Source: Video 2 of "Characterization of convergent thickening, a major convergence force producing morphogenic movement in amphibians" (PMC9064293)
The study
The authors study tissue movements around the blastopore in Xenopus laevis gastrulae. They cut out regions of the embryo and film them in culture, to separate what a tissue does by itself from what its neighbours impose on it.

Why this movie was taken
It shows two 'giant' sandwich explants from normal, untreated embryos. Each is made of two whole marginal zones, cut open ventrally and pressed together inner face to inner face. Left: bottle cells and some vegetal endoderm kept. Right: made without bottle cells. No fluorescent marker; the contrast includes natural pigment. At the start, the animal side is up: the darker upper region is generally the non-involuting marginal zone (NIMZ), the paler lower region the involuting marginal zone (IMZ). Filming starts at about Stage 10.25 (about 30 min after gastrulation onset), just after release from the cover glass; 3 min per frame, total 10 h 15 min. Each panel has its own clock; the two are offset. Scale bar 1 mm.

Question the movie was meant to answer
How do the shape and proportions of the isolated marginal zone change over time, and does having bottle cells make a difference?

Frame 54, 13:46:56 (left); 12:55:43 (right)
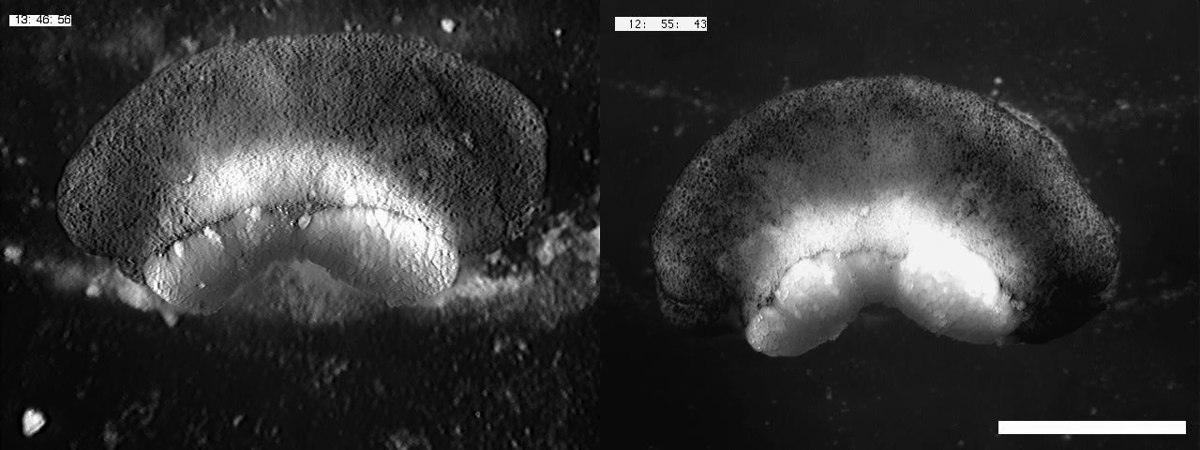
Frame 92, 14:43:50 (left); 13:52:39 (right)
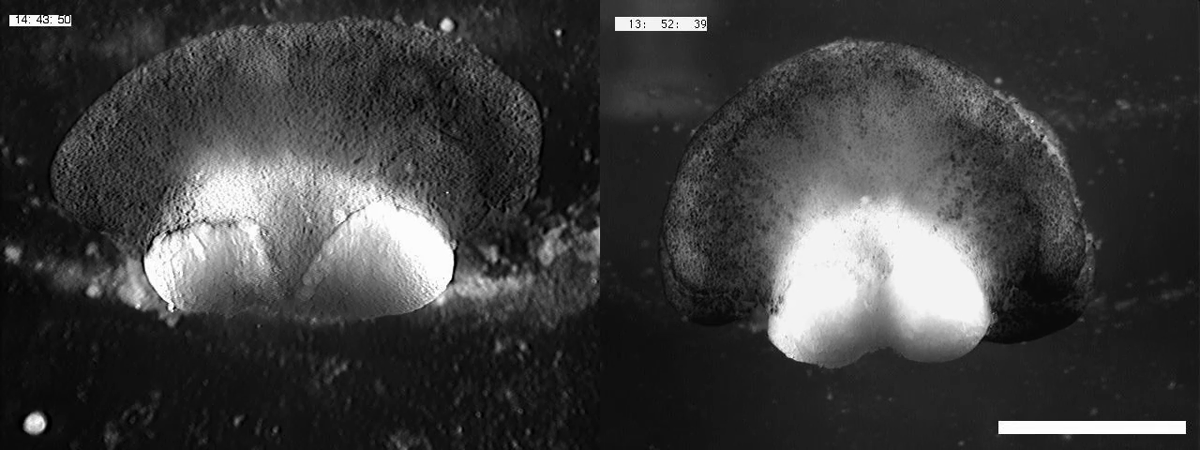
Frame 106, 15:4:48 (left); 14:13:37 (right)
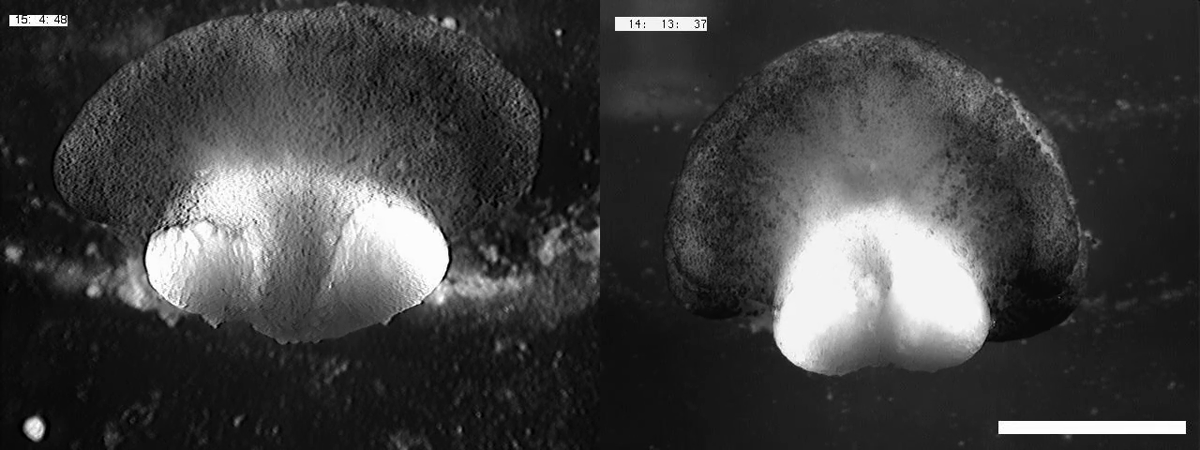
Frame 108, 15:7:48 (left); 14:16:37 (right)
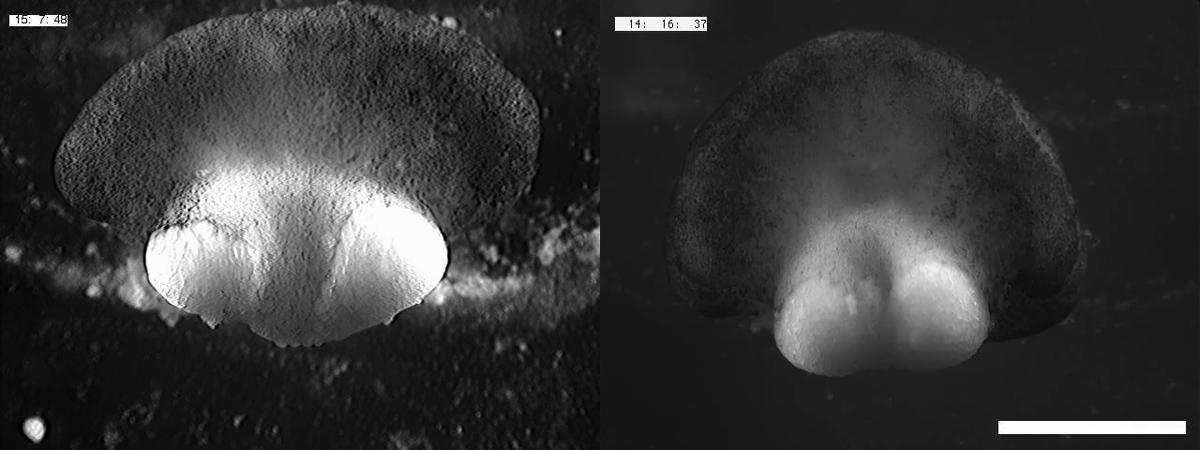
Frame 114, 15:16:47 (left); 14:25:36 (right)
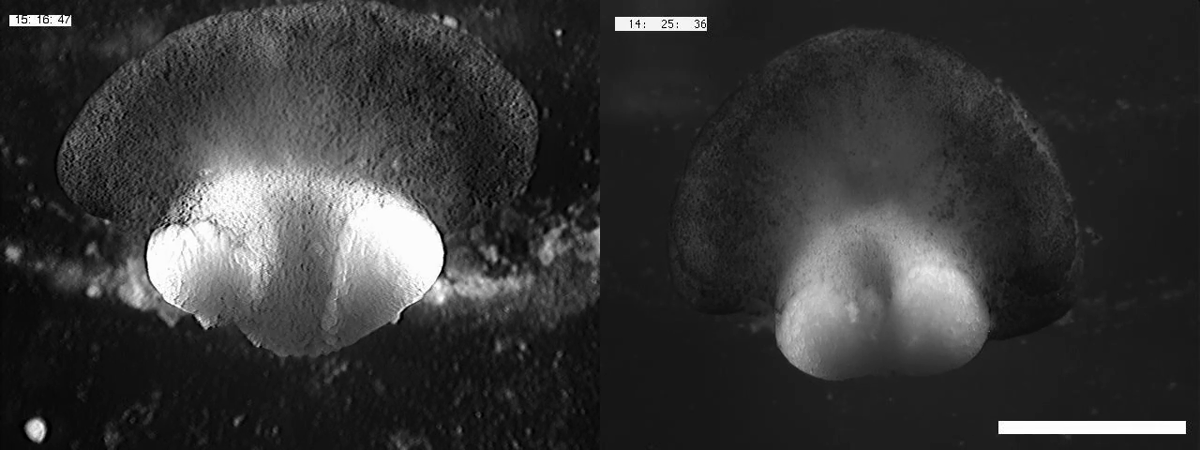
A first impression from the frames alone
The explant with bottle cells and endoderm stops narrowing for over an hour while its dorsal tongue starts to extend. Seen: the left explant's full width hardly changes from about frame 54 to frame 106, and its lobe width falls only slightly from frame 69 to 106. A V-shaped tongue forms and reaches the margin in the same period. The right explant keeps narrowing through the first part. The left then resumes narrowing by frames 125-137 at a pace similar to the right. Inference: retained endoderm may act as a wedge or load that temporarily blocks circumferential convergence, so the dorsal tongue must lengthen by drawing on depth or by parting the endoderm. This is one of the few real differences between the explants. The left vegetal margin also lies across a streak of material on the dish at this time, so adhesion is a serious alternative.

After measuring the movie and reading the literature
Explant outline pauses while its middle keeps narrowing
A piece of frog embryo that seems to stop narrowing for over an hour keeps narrowing in its middle while its flanks nearly stall and its curve flattens, and its single partner without bottle cells shows a later, milder lull; why this happens is untested.

A giant explant is a whole ring of frog marginal zone, cut open and left to narrow by itself. The first reader saw the one with bottle cells stop narrowing at frames 54-106 and suggested that retained endoderm blocks it. Every image is stored twice, so this is 78 minutes.

What cannot be settled here comes first. There is one explant per condition, no fate marker, no view of thickness, and no non-stick control. Cause is therefore untested.

The outline pause is real. The left lobes stay 302-313 px across throughout. The partner's lobes shrink from 265 to 212 px by frame 80, but then are flat as well until frame 106. The left's full width, measured along the upper region, slows to about 4 % per hour and does not stop.

The tissue itself keeps converging. Following material lines by optical flow, the middle third of the left IMZ converges at 22-32 % per hour through the window, while its flanks fall from 15 to about 4-7 % per hour and recover after frame 106. The partner's flanks fall later, to 3 % per hour at frames 86-106. What sets the left apart is mainly curvature: its band straightens (chord/arc 0.87 to 0.96), which hides convergence from an end-to-end measure, while the partner bows further (0.89 to 0.82).

So the pattern of lagging flanks and a converging middle is seen in 2 of 2 explants of this movie, and in none of the four other explants tracked. A normal dorsal explant slows at the same stage, but its middle slows too. In a ventral giant, the sides, which contain dorsal tissue, slow while the ventral middle speeds up, against a simple dorsal-leads rule. A lithium giant is merely slow. A ventralized giant, built with bottle cells and endoderm, converges at 7-11 % per hour without a pause, so those tissues alone are not sufficient, in one explant.

The likeliest reading, at about 45 %, is the handover from convergent thickening to convergent extension, which the paper places at two hours. The 2018 study from this group reports the same split in loaded explants, with dorsal strain -7.2 and ventrolateral +1.1 % per hour, but calls free explants uniform. The source plots standard giants to about 2.5 hours, and I found no mention of the pause.

Adhesion stays open: the lobe tips lie on debris that hardly moves, which a firm bond would also give. A share for endoderm stays open too, since the left lull is earlier and longer. Regional rates from several free giants, with and without endoderm, on a non-stick surface would decide.

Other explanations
1. Retained endoderm/bottle cells as wedge or load (first reader). For: the left pause is earlier and longer, only the left straightens, and PMC9064293 says vegetal endoderm resists and slows convergence in the embryo. Video 7, the one other explant that slows, also has bottle cells. Against: the right explant lulls without them (lobes flat for 39 min, flanks -3.3 %/h); Video 3 has them by design and does not pause (n = 1, and it lacks CE, so an endoderm x CE interaction is not excluded). About 20% as main cause; contributor not excluded.
2. Adhesion to the debris streak. For: the lobe tips lie on it and barely move. Against, weakly: debris shifts by less than about 2 px over 54-106, but a firm bond would look the same; the lobes later move inward (right edge 448 to 425 px, left only 146 to 154 px by frame 138, an asymmetry that adhesion could explain); the right explant lulls with no such streak. About 15%; not excluded.
3. End of early elastic recoil/rounding after release from the cover glass, with flanks simply slowing down. For: flank rates fall steadily from the first frames in both explants. Against: the recovery after frame 106-126. About 10%.
4. Bottle-cell re-spreading widening the seam: seam material spreads +10.7 to +27.5 %/h. Cannot explain the right lull. About 5%.
5. Measurement artefact (saturation, fixed rows, flow error): about 5%; material lines and gradient edges agree on the left.

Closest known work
Nearest paper opened: PMC5896886 (2018, same group). Same: after stage 10.5 the central CE region keeps converging while the lateral CT region does not (Table 1: dorsal -7.2, ventrolateral +1.1 %/h), explained by weak flanks in series with a strong centre. Differs: explants held under load between strips, 2-7.5 h; it states that free giants converge uniformly at 10 %/h (data not shown). Its convergence-rate figure could not be viewed and may already show this slowing. It also mentions temporary stalls of blastopore closure in embryos (personal observation).
Left as new: a transient version of that split in 2 unloaded explants.
PMC9064293 (source, opened): transition and endoderm resistance; no pause found. PMC5915173, PMC8553573: search openings only. Poznanski et al. 1997 and Hardin & Keller 1988: cited by the source, not read.

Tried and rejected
Threshold outline of the left explant: joined to the debris streak and failed after dimming. Fixed-row kymographs: tissue slides along its long axis, illustrative only. Two-point tracks on the left lobes gave +13 to +16 %/h, local spreading of the endoderm surface and not outer width. First run on the other movies printed nothing, repeated in checks. Video 24 not measured: begins at G+2.2 h, very small image. My first draft called the right lobes steadily narrowing; the same measurement shows them flat over frames 80-106, now stated.

